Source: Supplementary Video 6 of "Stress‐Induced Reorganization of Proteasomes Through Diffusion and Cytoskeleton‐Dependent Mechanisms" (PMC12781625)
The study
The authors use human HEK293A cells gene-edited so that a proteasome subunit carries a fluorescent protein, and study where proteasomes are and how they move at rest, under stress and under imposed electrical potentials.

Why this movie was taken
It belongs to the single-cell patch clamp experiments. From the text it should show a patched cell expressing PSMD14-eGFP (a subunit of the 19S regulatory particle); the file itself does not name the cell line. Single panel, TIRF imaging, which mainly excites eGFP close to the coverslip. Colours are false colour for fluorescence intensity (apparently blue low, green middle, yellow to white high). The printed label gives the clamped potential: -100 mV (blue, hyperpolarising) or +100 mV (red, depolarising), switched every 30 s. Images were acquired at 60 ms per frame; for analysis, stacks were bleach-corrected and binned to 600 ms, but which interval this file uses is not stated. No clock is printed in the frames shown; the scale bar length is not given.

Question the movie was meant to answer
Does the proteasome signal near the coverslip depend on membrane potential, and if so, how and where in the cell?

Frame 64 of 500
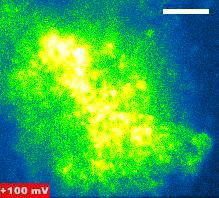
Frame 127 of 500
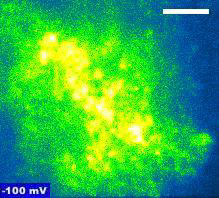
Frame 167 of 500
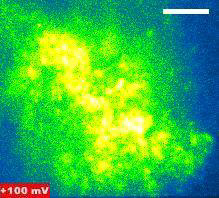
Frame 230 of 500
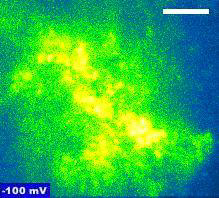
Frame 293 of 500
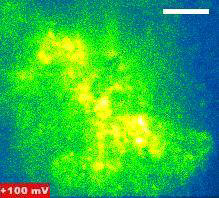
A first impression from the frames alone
Successive peaks and troughs slip later each cycle, so the rhythm may be a free-running oscillation slightly slower than 60 s. Frames and notes: peaks move from near the switch to about 4, 6, 7 and 13 s after depolarisation, and troughs from about 1 to 4, 5 and 8 s after the return. If frames are 600 ms apart, the mean interval is nearer 63 s than the imposed 60 s. Knowledge: a strictly driven response settles at a fixed lag, whereas an unentrained rhythm drifts in phase; cortical and calcium rhythms of about a minute exist in other cells. Inference: the rhythm could be intrinsic and only accidentally close to the protocol period, or weakly entrained, or voltage-driven with a lag that grows as the dialysed cell changes. Five cycles cannot separate these. This is the strongest challenge to a simple voltage effect.

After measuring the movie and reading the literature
Proteasome rhythm slips against printed voltage labels
In one patched cell the proteasome glow near the base rises and falls about 4% more slowly than the printed voltage labels; a mismatch between labels and true switch times is the likeliest cause but is unproven, and a self-running rhythm is less likely because one other cell, labelled with steps twice as long, cycled about twice as slowly.

The deciding tests, recording at constant voltage and checking the amplifier's command trace, cannot be run on published files. The cause of the slip is therefore inferred.

What is seen: in this one cell, proteasome fluorescence rises under -100 mV labels and falls under +100 mV labels, but turning points come steadily later. Labels switch every 50 frames exactly; the signal repeats every 104 frames, CI about 103-106, and a simulated locked signal almost never gives this. All nine turning points fit one line, half-period 52.5 +/- 0.3 frames, running from 5 frames before the label to 18 after.

Across the movies opened, 2 of 4 patched cells with a measurable rhythm slip: this one and one panel of Video 8 (108-111). Another panel of Video 8 (99) and Video 5 (197-202 against a labelled 200) do not.

The free-running reading is not supported. The reader proposed changing the step length. Video 5, with labels twice as far apart, has one patched cell whose period is near 200 frames. A rhythm like this cell's, injected there, is recovered, so the test could have seen it. But it is one cell, about two cycles, and another proteasome subunit; it does not exclude a rhythm here.

The likeliest cause is that printed voltage and camera frames do not share a clock. The slip is straight, and the first peak precedes the switch that should cause it. The paper's marks also conflict: Fig 3B needs about 0.65 s per frame rather than 0.6, and the Fig 3C bar differs from Video 5's labels by about 25-40 frames (by eye). Fig S8C's holding periods make a cycle slightly over 60 s plausible. Against this, two cells do not slip and the two that do differ, so every recording would need its own mismatch. I put it at 52%.

A truly growing lag (22%) fits almost as well. A mechanical, focus or illumination part (12%) is also open: the corner outside the outlined cell shares the rhythm at similar relative size, and image position wobbles by about 0.05 pixel, although both unpatched neighbours in Video 5 lack it. An intrinsic rhythm gets 8%.

Fig 3B already plots the slip, uncommented in the passages read. The nearest outside paper opened, PMC3009597, uses phase-locking of calcium responses; it does not concern proteasomes. What is left as new is a caution: response delays cannot be read from this movie to better than about 10 s until the command record is aligned.

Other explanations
1) Driven response with a truly growing lag (about 22%). For: lag rises over the recording; dialysis is expected in whole-cell recording; cells could differ, as 2 of 4 slip. Against: no curvature; first peak before its label.
2) Mechanical, focus, illumination or normalisation rhythm, tied to the protocol or not (about 12%). For: the corner outside the outlined cell shares the rhythm at similar relative size, and image position wobbles with a similar period; the corner could be a neighbour, but its patch state is unknown. Position estimates can also be pulled by brightness changes. Against: 2 of 2 unpatched neighbours in Video 5 lack a 100-104 or 200-frame rhythm; far-left background is almost flat.
3) Free-running or weakly entrained rhythm (about 8%). For: CI excludes 100; first peak leads its label; only some cells slip. Against: with doubled label steps the one cell available (Video 5, PSMB2, about two cycles) has a period near 200 and a 104-frame component of only 0.4% of mean; a Video 6-sized rhythm injected there is recovered at 102-108 frames, R2 0.30-0.40. This is a different cell and subunit, so it does not exclude a rhythm in this cell.
4) Noise or detrending (about 1%). Remaining 5%: undecided.

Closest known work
PMC12781625 (source; opened): same cell and rhythm, plotted in Fig 3B and read as a voltage response. Left over: the measured slip and the disagreement between movie labels and figure bars.
PMC3009597 (opened, passages): calcium responses of mammalian cells to periodic stimulation, with phase-locking used to infer circuit properties. Same logic of lock against slip; differs in stimulus, readout and no proteasomes.
PMC7380942 (not opened): periodic Rho GTPase waves in migrating cells; no voltage or proteasomes.
PMC12407341 (not opened): detuned periodic stimulation of cortical slices.
Ten searches returned no other paper on proteasome oscillation or its phase against voltage; open-access titles and abstracts only.

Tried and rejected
Unchanged frames (none). Detrending order (same period). Colour map (raw red agrees). Locked-100 plus noise (rejected). Locked response with constant delay (worse fit). One camera error for all movies (contradicted by 2 of 4 cells). Insensitive test in Video 5 (injected rhythm recovered). NOT rejected: linearly growing lag; a mechanical or illumination contribution (corner and position signals).

